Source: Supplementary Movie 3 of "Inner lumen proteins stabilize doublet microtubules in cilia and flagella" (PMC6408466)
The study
The authors ask what two little-studied flagellar proteins, FAP45 and FAP52, do in the single-celled green alga Chlamydomonas, which swims with flagella. They use insertion mutants that lack one protein or both, and compare their swimming, flagellar structure and microtubules with wild type.

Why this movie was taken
It is part of the basic description of how the mutants move. It shows only the double mutant fap45fap52, which lacks both proteins, taken from a confluent (densely grown) culture in TAP, the standard growth medium; the label in the frame reads "fap45fap52 in TAP confluent". There is one panel and no wild type alongside. The image is greyscale and looks like dark-field light microscopy, the method the paper gives for its motility videos: cells appear bright on a dark background because they scatter light. There is no fluorescent marker. The file has 452 frames; no clock or scale bar is visible in the frames seen, and the frame rate of this movie is not stated.

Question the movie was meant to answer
How do cells lacking both FAP45 and FAP52 behave when they come from a confluent culture?

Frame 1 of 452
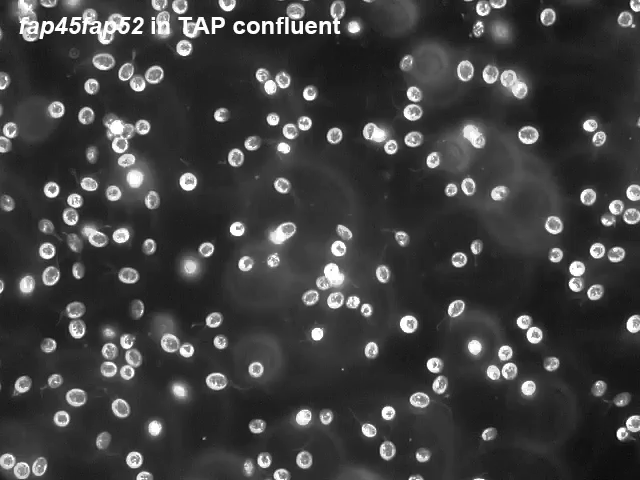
Each bright oval is a Chlamydomonas cell, scattering light from its wall and its granular interior, which is largely chloroplast. A cell normally swims with two flagella that beat in a breaststroke. Inside each flagellum, nine doublet microtubules surround a central pair, and dyneins make neighbouring doublets slide; the doublets must bend thousands of times without splitting or breaking. Structural work in cilia places FAP45 and FAP52 inside the B-tubule, the incomplete tubule of each doublet, where they probably brace its wall. These cells lack both proteins, so the movie asks whether their flagella still drive movement when the cells come from a dense culture, where nutrients are likely running low and cells may be stressed.

The population looks largely intact: most cells are separate, smooth-edged ovals, with a few pairs and small clusters that could be chance overlaps, adhesion or unseparated daughters. Several cells carry a thin, straight or curved filament at one end, so at least some have assembled flagella. Where none shows, the flagellum may be absent, out of focus, too faint or beating too fast to resolve. Many cells share one focal plane, perhaps settled near the glass, while broad halos mark others at different depths. One frame cannot show who is swimming.

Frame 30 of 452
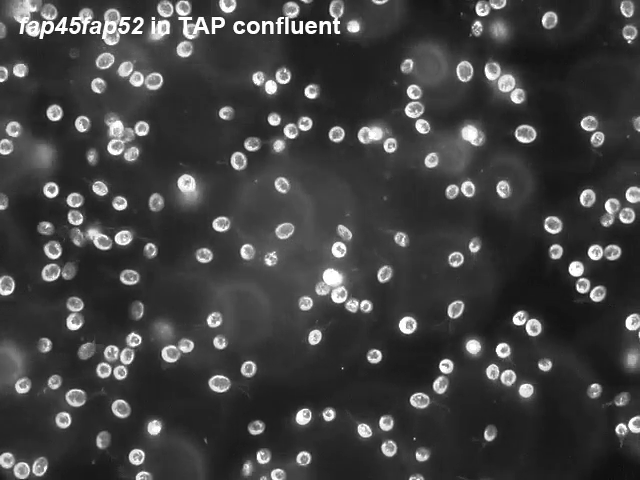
Some cells are swimming, so flagella lacking both FAP45 and FAP52 can still generate thrust, but most of the population makes little headway. Several out-of-focus cells, above or below the main layer, travel steadily for several cell lengths. They head in different directions and pass settled neighbours without carrying them along, which argues for self-propulsion rather than bulk flow. Some blur further as they go, meaning they are also changing depth. In the focal plane, most cells shift by about one cell width or less, a few turn in place, and their small displacements do not share one direction.

The slow cells may be stuck to the glass, weakly beating or jostled; their flagella are too faint to distinguish these, and without wild type or a frame rate the speed cannot be called a defect. Some clusters from the first frame were chance overlaps, because swimmers moved off and left single cells behind, while others remain together.

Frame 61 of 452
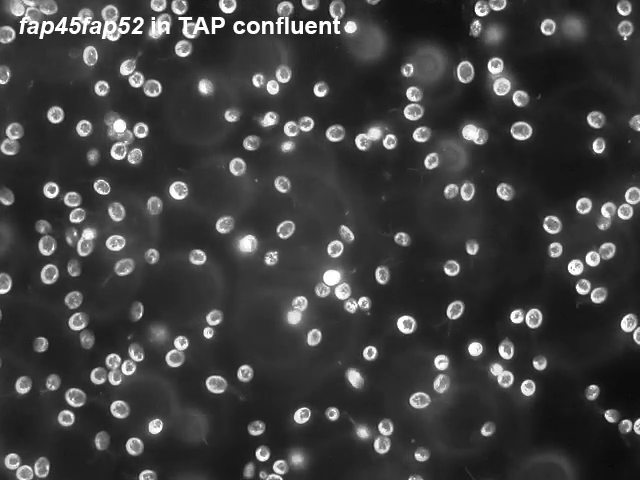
The population stays split between a minority of free swimmers and a majority that hold their places, so the double mutant's flagella keep driving some cells without obvious stalling. One swimmer pulls away from a settled neighbour over several cell lengths, spreading into a wide, fading ring as it leaves the focal plane. Others approach and sharpen into focus, one coming to lie over or beside a stationary cell.

Many of the slow cells are not inert. Several ovals swing markedly in orientation while their centres move by about a cell width or less, and adjacent cells do not turn with them. Thermal motion should reorient cells this large only slowly, so weak or uneven beating, or pivoting on a flagellum stuck to the glass, is the likelier cause, although wakes from swimmers could help. One turning cell intermittently shows a thin flagellum, so having an assembled flagellum does not guarantee progress. The larger clusters largely hold together, suggesting some adhesion.

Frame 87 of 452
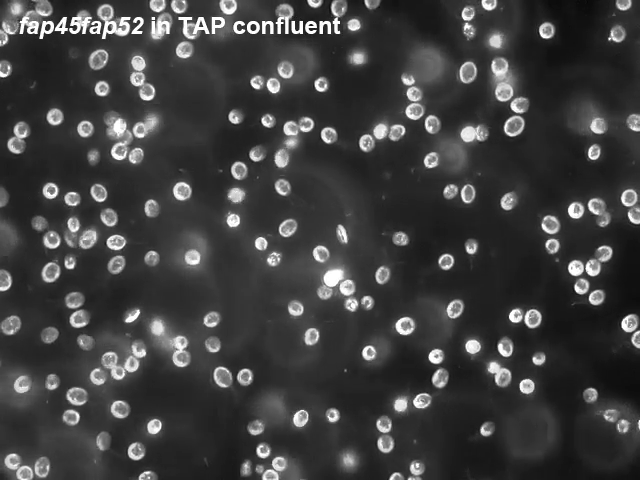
The free swimmers now show that flagella without FAP45 and FAP52 can sustain a beat, though steering differs between cells. One cell leaves a settled neighbour and travels about six cell lengths on a nearly straight path, blurring as it changes depth, and ends over a stationary cell that it does not displace. Its steadiness implies two flagella pulling about equally, stroke after stroke. Another first heads one way, then arcs back and leaves in nearly the opposite direction, probably through a temporary imbalance between its flagella; wild-type cells also turn, so this is not evidence of damage.

Swimming can also give way to rest. A third swimmer crosses a resident's image, slows within about two and a half cell lengths, and holds beside that resident for the last ten frames. Its beat may have stopped or weakened, or it may have stuck.

Most cells stay put. One dim oval, unchanged since the start, turns within about eight frames into a thin, bright crescent as a swimmer passes within about a cell length. A wake or brief contact probably tipped it. Its narrow edge view suggests a flat body, such as a collapsed cell or a shed mother wall, rather than a plump cell.

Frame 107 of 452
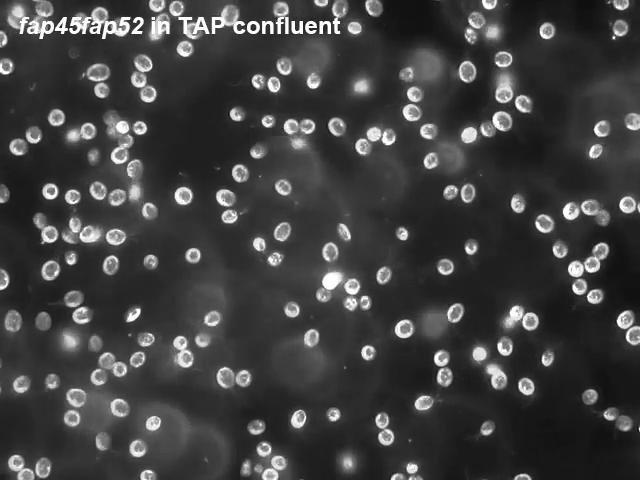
Flagella lacking FAP45 and FAP52 go on propelling a minority of cells through a mostly stationary population. The swimmer that arced back now threads down past a cluster of residents, covering about four cell lengths. A second swims nearby on a different heading, and a third spreads into a broad ring as it changes depth. None visibly stalls, which adds to the case for sustained beating.

The cell that swam in and stopped beside a neighbour stays there. Both sharpen with little sideways travel, and a thin flagellum shows at the neighbour's end, so the pair is held near the focal plane by weak contact, settling or quiet flagella. Another resident holds a thin flagellum out straight, in nearly the same direction for much of the interval, and goes nowhere. That flagellum is assembled but apparently not beating, perhaps because it is stuck to the glass or quiescent; the movie cannot say whether the missing proteins are responsible.

The body that tipped edge-on keeps its thin, bright outline throughout and barely moves. That fits a passive, collapsed cell or shed mother wall better than a live cell turning in place.

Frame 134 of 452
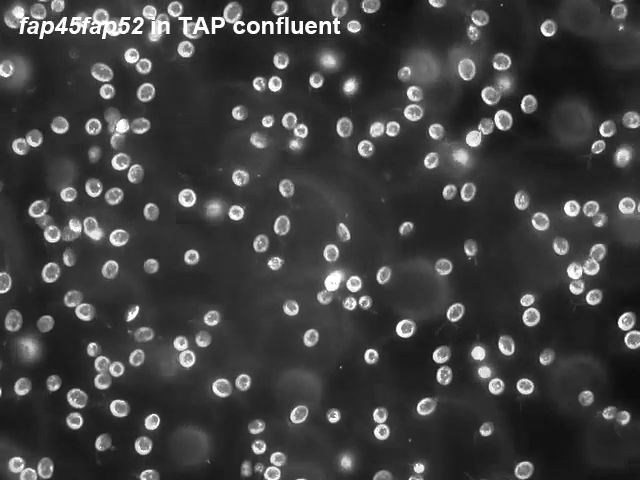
Besides fast swimmers and stationary residents, some cells now move slowly, so progress in this mutant looks graded rather than all-or-none. The swimmer that earlier threaded past a cluster continues on much the same course for about five cell lengths, spreading into a wide ring as it changes depth, which extends the case for a sustained beat. A blurred cell drifts steadily for only about two cell lengths over the same time, losing focus. Weak thrust, a path mainly along the viewing axis, or sinking could explain it.

Resident status is also not fixed. The cell that swam in beside a neighbour and then sat there for about 40 frames shifts around that partner, separates and blurs. One mutant cell has thus gone from swimming to rest and back to moving, perhaps as adhesion loosened or its flagella restarted, so a stationary cell here need not have lost the ability to swim. Another touching pair rotates but stays together.

A resident's straight flagellum fades from view midway while the body barely moves. It may have tilted out of focus or resumed beating, so the earlier quiescence need not have been permanent.

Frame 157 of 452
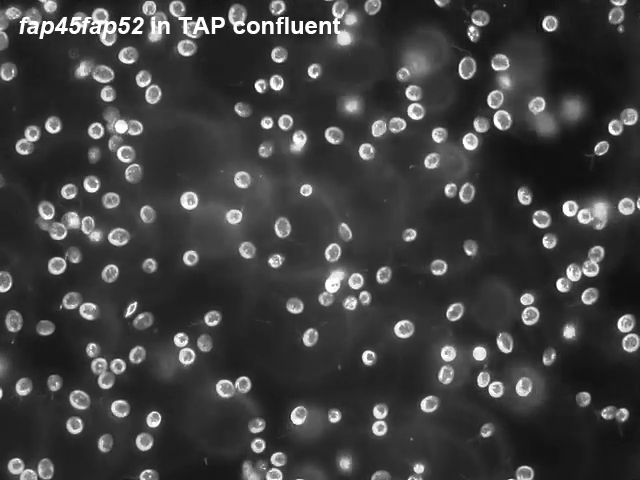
The swimmers move in three dimensions, so sideways travel understates how many mutant cells are motile. One cell starts as a broad, defocused halo, contracts to a compact bright body within about eight frames, then travels sideways for about two cell lengths. Another halo tightens almost in place, while a third cell dissolves into haze with little lateral shift. These depth changes are fast enough that swimming is likelier than sinking, which strengthens the viewing-axis explanation for the earlier slow drifter.

The cell that had just left its partner heads back to it as a blurred body, meets its image, then turns sharply away and spreads into haze. Contact, wall effects or flagellar imbalance could have redirected it, but it is evidently propelling itself again; the partner stays in place.

A resident extends two thin flagella from one end, and their visible outlines change while its body stays put. It has built both flagella, so missing flagella do not explain its lack of progress. One crescent now appears as an empty, pointed outline, favouring a shed wall or dead cell.

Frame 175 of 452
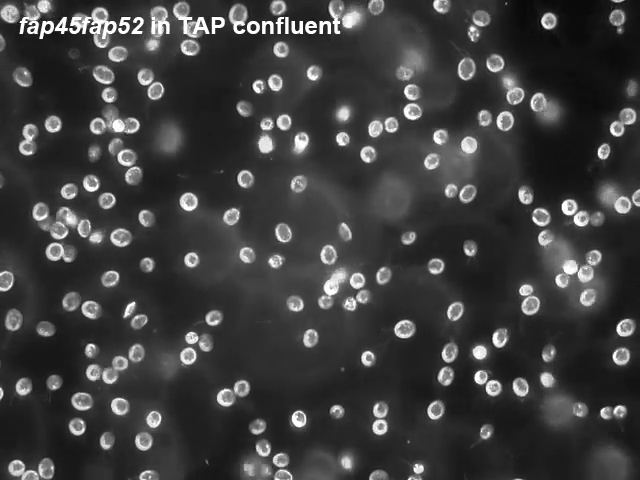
Flagella lacking both proteins carry several cells through the focal plane without visible interruption. One swimmer begins as a wide halo, travels about five cell lengths and sharpens steadily into a compact oval. Another on a similar course tightens midway, then blurs again, as expected if it passes close to the plane of focus. A third leaves a settled neighbour and spreads while keeping a steady course.

These three share a rough heading, but a swimmer near the middle goes almost the opposite way and residents stay put, so flow is unlikely; chance or a common response to light could align them.

Thrust still looks uneven: a blurred cell shifts only two or three cell lengths, uncovering a resident that had been hidden by its glow, though swimming in depth could lower its apparent speed.

The resident whose two flagella were visible loses sight of them as its body turns slightly, while another holds two short threads at one end and makes no headway. Flagellar assembly and net progress remain separable, but the cause is unresolved.

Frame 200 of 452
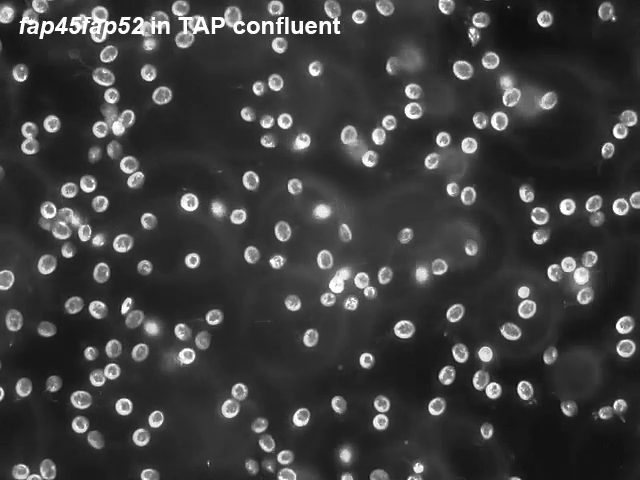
Motility through depth now explains several apparent arrivals and departures: mutant cells pass through the focal layer and out again while under way. Two start as broad halos. One contracts almost in place, is sharp about 12 frames later, then travels roughly three to four cell lengths and begins to blur. The other sharpens within about eight frames and covers a similar distance on a different heading before losing focus. Such quick crossings without a pause fit sustained thrust better than sinking or settling, although which side each enters from cannot be told.

Swimmers also pass close to residents without carrying them off. One slides past a small cell and fades beyond it. During the passage the resident goes from a compact spot to a clear oval, shifting by less than a cell width. It probably tipped from an end-on to a side-on view, perhaps helped by the swimmer's wake or its own flagella.

Most residents still hold their places, so the mixed population persists.

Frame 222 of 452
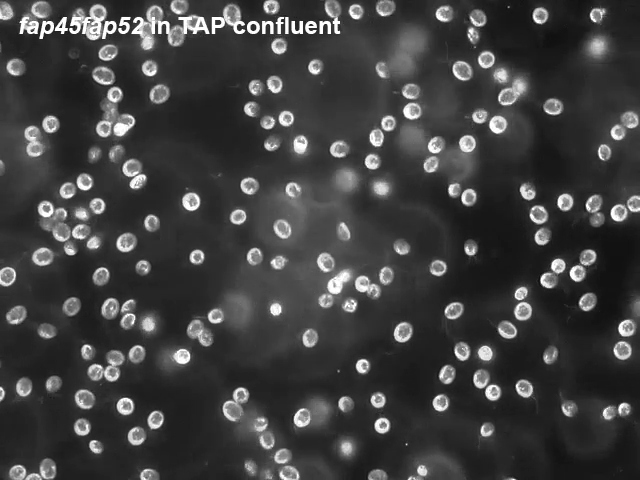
A mutant cell can pause its swimming with both its body and its flagella at rest. A defocused swimmer sharpens beside a small group of residents and then holds within less than a cell length for about 20 frames. For roughly ten of these, thin flagellar threads project from one end, and since fast-beating flagella are too blurred to see, they are probably still or beating weakly. The threads then vanish and the body begins to blur, so it is leaving the focal plane.

Elsewhere thrust is steady through close encounters. One swimmer approaches a resident, passes across its image and leaves it behind, covering about five cell lengths on a gently bending course near focus. Because it neither slows nor carries the resident away, the two probably crossed at different depths. Another covers a similar distance almost the opposite way, again arguing against flow.

Some residents creep too: one moves about a cell length and contracts into a small, bright spot, probably turning end-on or changing depth. Beside the paused cell, the thin crescent opens into a broader, dimmer wedge, as a flat body would when it rolls off its edge, while another thin body near the central cluster keeps its shape.

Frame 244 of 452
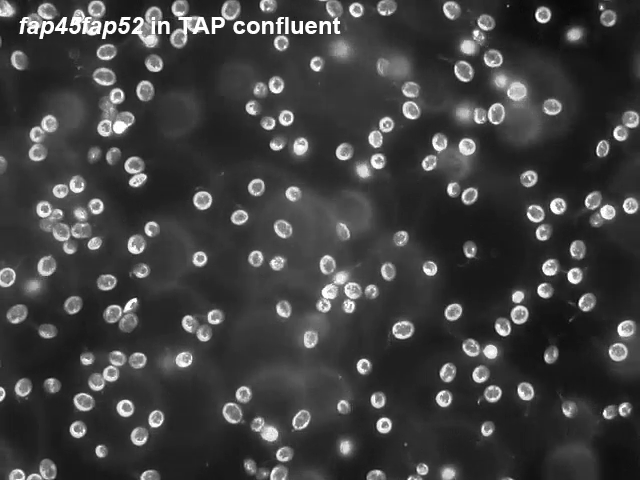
Swimmers lacking both proteins keep steady thrust in opposing directions. Near a small group of residents, one cell begins as a wide halo, passes across a settled oval, tightens to a compact spot and leaves on nearly its original heading. Over the same period the cell that had paused with its flagella showing moves off the opposite way for about three cell lengths, spreading into a broad ring. Its pause was therefore reversible, and the opposite headings again favour self-propulsion over flow.

Not every encounter is a clean pass. A third cell sharpens, lingers beside a resident for much of the interval, then edges away, perhaps after brief flagellar contact or a pause in beating. Another resident keeps two short threads at one end; their outlines change while its body barely moves, so any beating gives little net thrust.

The small bright spot noted earlier opens back into an oval almost in place, so its change was a reversible tilt or depth shift. The thin body that had just opened narrows again into a sharp, bright crescent. A flattened cell or empty wall rocking back onto its edge would explain that, though I cannot tell which.

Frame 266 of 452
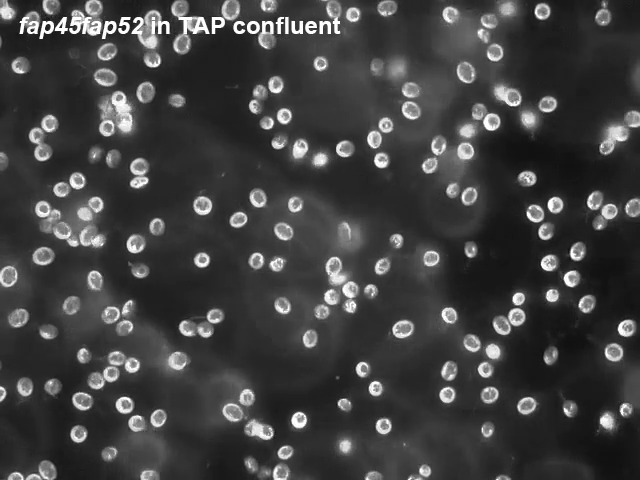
Cells lacking both proteins keep swimming, with thrust directed by turns through depth and across the focal layer. A broad halo contracts into a sharp oval while its cell travels three to four cell lengths. Another cell blurs and resharpens with little sideways shift, then slips past a resident and away. Its path probably changed from mainly depthwise to mainly in-plane, so a low apparent speed need not mean a weak beat. A third, never in focus, holds its course for about six cell lengths.

Overlap also hides motile cells among the residents: one bright oval stretches, then resolves into a resident and a second, blurred cell that edges off about two cell lengths. Elsewhere a defocused cell sharpens as it nears a cluster, where its image merges with the others; contact is possible but unproven.

The recent sharp crescent becomes a dim, narrow oval again in place, favouring a thin body or empty wall rocking over a fresh collapse.

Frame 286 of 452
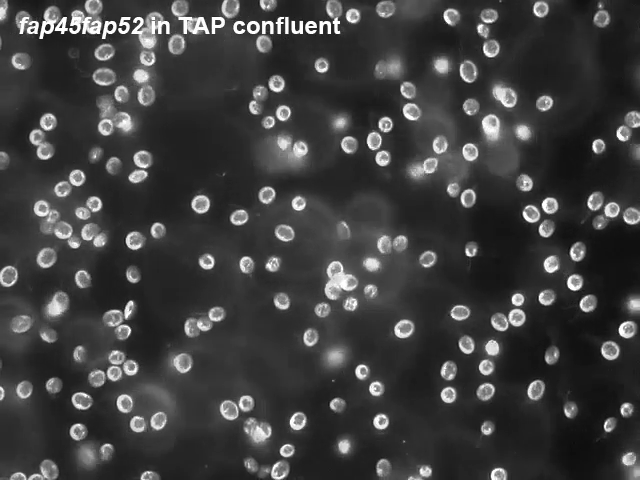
Close encounters now move residents as well as redirect swimmers. A blurred swimmer passes across two settled ovals in turn. The first turns and shifts by less than half a cell length; the second jumps sideways by about three-quarters of a cell length within roughly five frames, just as the swimmer overlaps it. Near the thin body by the central cluster, another oval briefly smears as a defocused cell approaches, then turns and creeps just over a cell length to lie beside a neighbour that hardly shifts. Flagellar contact, or a burst from the oval's own flagella, is likelier than a broad wake. At least some residents are therefore loosely held, if at all.

Another swimmer curves around a resident, passing beneath it and up the other side while slowing and blurring. Unequal flagellar strokes, a surface or brief flagellar contact could produce this; the mutation need not.

Sustained thrust continues elsewhere. A halo contracts as its cell travels about six cell lengths, and another swimmer passes behind a settled pair without displacing either cell. A blurred cell slides over a resident and lingers, so their images merge; adhesion remains unproven.

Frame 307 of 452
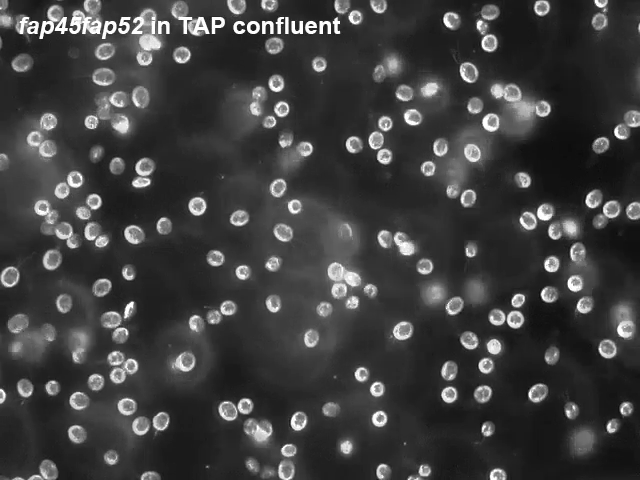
Cells lacking FAP45 and FAP52 can keep swimming through tight spaces among their neighbours without being captured. One begins as a wide haze, contracts as it passes a resident, then crosses the image of a loose trio and emerges beyond it, covering five to six cell lengths in a fairly steady advance. The trio's cells shift by only about half a cell length, and not all the same way, so a wake or light contact may have nudged them, but none is carried along. Another swimmer, always blurred, holds a nearly straight course for six to seven cell lengths, again implying balanced flagellar thrust.

Slower behaviour persists. A blurred cell separates from the resident it overlapped and moves about two cell lengths, while its neighbour spreads into haze almost in place, probably changing depth. Another edges up to a settled pair; adhesion is unproven. Several residents creep by up to about one cell length in differing directions, which fits weak beating or local wakes better than shared flow.

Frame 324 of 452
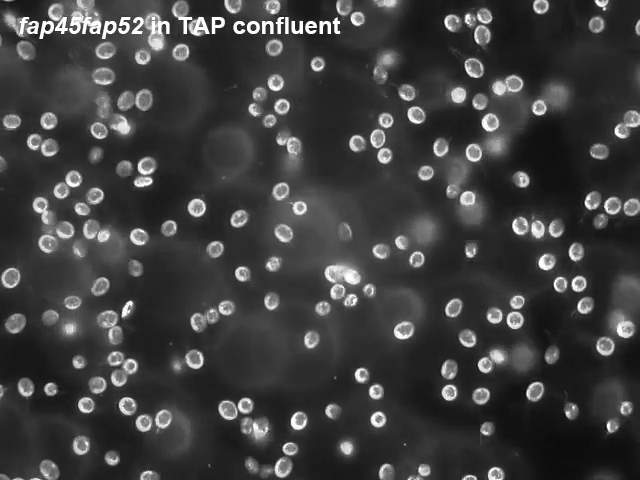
Swimmers lacking both proteins again keep their thrust while crossing the images of residents. One halo contracts as it approaches a small resident with short threads at one end, covers it, then blurs again while continuing on nearly the same heading for five to six cell lengths. The resident stays in place, so the two probably crossed at different depths. A second swimmer passes another resident over about four cell lengths on a diverging course, also without carrying it off.

Residents can rearrange actively, too. In a loose trio, one cell glides about a cell length over roughly nine frames and slips between its neighbours, turning a triangle into a row. One neighbour is displaced sideways by less than half a cell length, perhaps pushed aside. Weak flagellar beating is the likeliest cause, although flagellar gliding or a wake could contribute.

Nearby, a blurred cell sharpens along a slow, curved track of about two cell lengths, reinforcing the graded progress seen earlier.

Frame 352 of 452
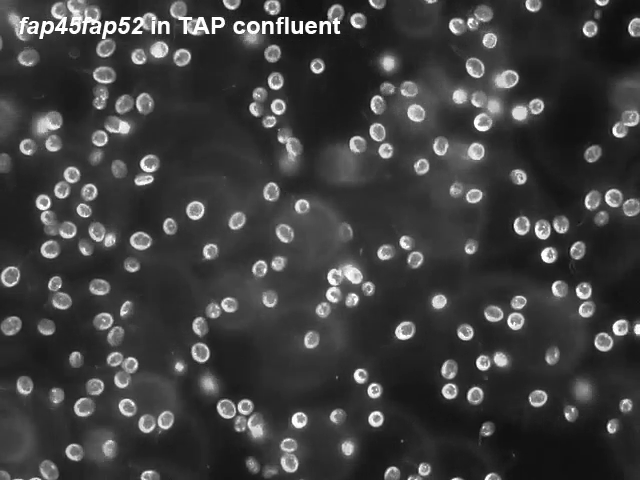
Thrust from flagella lacking both proteins is clearly steady in one cell and much less direct in another. The first enters as a haze, sharpens, passes close to a settled oval and then blurs, covering roughly nine cell lengths on a nearly straight course. That is the longest run so far, again implying two flagella pulling about equally. A second cell also sharpens, but it pauses, veers, then arcs back and drifts up to a resident, ending only two to three cell lengths from its start. Uneven strokes, a brief stop, a helical path or a nearby surface could explain this; attachment at the end is unproven.

Beside it, a broad halo tightens into a compact body with little sideways travel, another depthwise arrival. Among residents, one oval creeps steadily for about a cell length toward a neighbour, more like weak propulsion than a single wake. The recently sharp crescent opens into a dimmer oval again, supporting a thin body or empty wall that rocks.

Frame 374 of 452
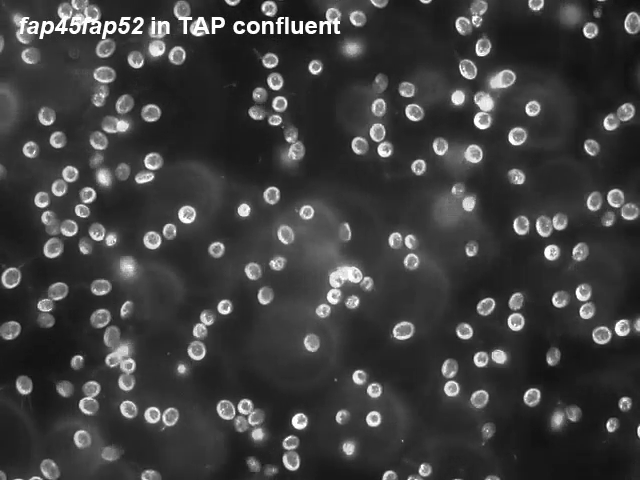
The boundary between resident and swimmer is crossed again: a compact cell in the focal layer dissolves into an expanding ring while its centre shifts only about a cell length, so it leaves mainly through depth. That pace fits swimming better than sinking.

Elsewhere, thrust holds across crowded ground. A haze contracts as its cell crosses a short chain of residents and travels about five cell lengths, until its image merges with another group. The chain barely moves, so the two probably passed at different depths. A second swimmer, above that region, covers about four cell lengths on a curving course between settled cells.

Contact does not immobilise every cell. One of a close pair brightens and blurs as it swings around its partner, then sharpens on the other side, while the partner shifts less. Weak beating around a loose adhesion is plausible. A lone oval contracts steadily into a small bright spot almost in place, probably tipping end-on or changing depth.

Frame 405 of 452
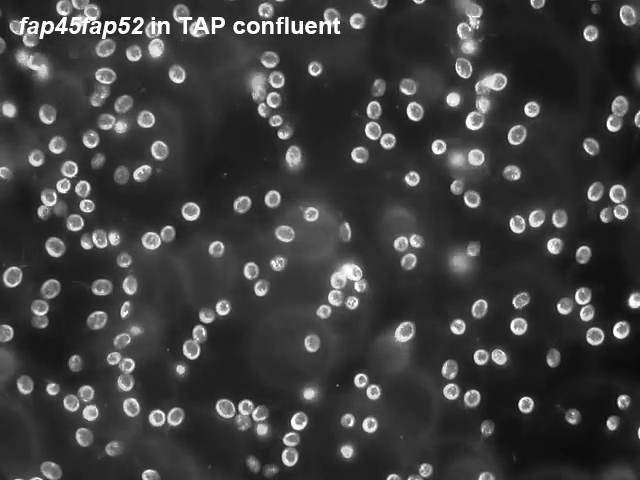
Flagella lacking both proteins again drive long, steady runs, and one passage coincides with a change in a resident. A blurred swimmer crosses a small settled cell, sharpens, blurs again and passes over a narrow, bright body, covering about seven cell lengths. The narrow body holds its shape until the two images overlap, then opens into a granular oval within about ten frames. A wake or brief contact probably tipped it. Its grainy interior suggests a flattened cell with contents rather than an empty wall, a distinction I could not make for other thin bodies.

A second swimmer runs about eight cell lengths on a different heading and crosses a large oval. That oval looks rounder before the swimmer arrives and ends clearly turned, so its own flagella may have contributed.

Not every arrival keeps moving: one halo contracts into a sharp oval over about 30 frames and shows little net displacement over the last ten, as if settling, pausing or now moving weakly.

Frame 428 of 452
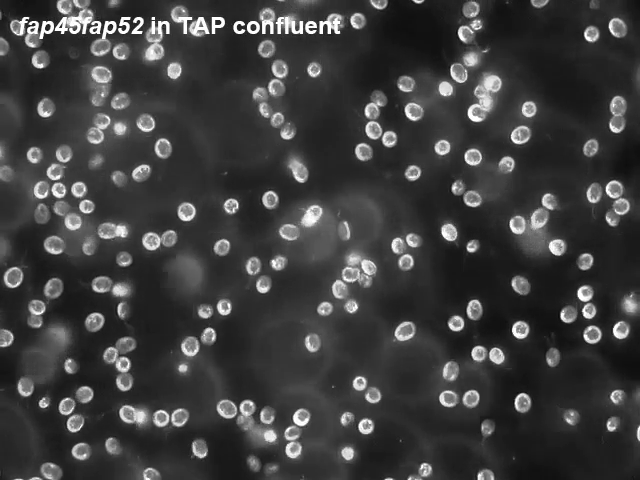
Flagella without FAP45 and FAP52 keep some cells moving while other arrivals slow to resident pace, so the mixed state persists. A hazy swimmer sharpens as it passes a settled oval and covers about five cell lengths before its image merges with a small resident's. Another travels a similar distance on a different heading, crosses a resident and stays blurred. A third moves quickly past a settled pair, then spreads into a ring, probably turning into depth.

By contrast, one halo contracts into a compact body within about eight frames, then edges along by only about a cell length. The earlier arrival that slowed has likewise become a resident: it holds its place in a column of cells within about half a cell length, turns slightly, then brightens and blurs almost in place over the last few frames, probably tipping or beginning to leave focus.

A slower blurred cell slips along a column of residents and ends beside an oval, which turns markedly while shifting less than a cell length. Flagellar contact or a local wake probably turned it, though its own beat could contribute.

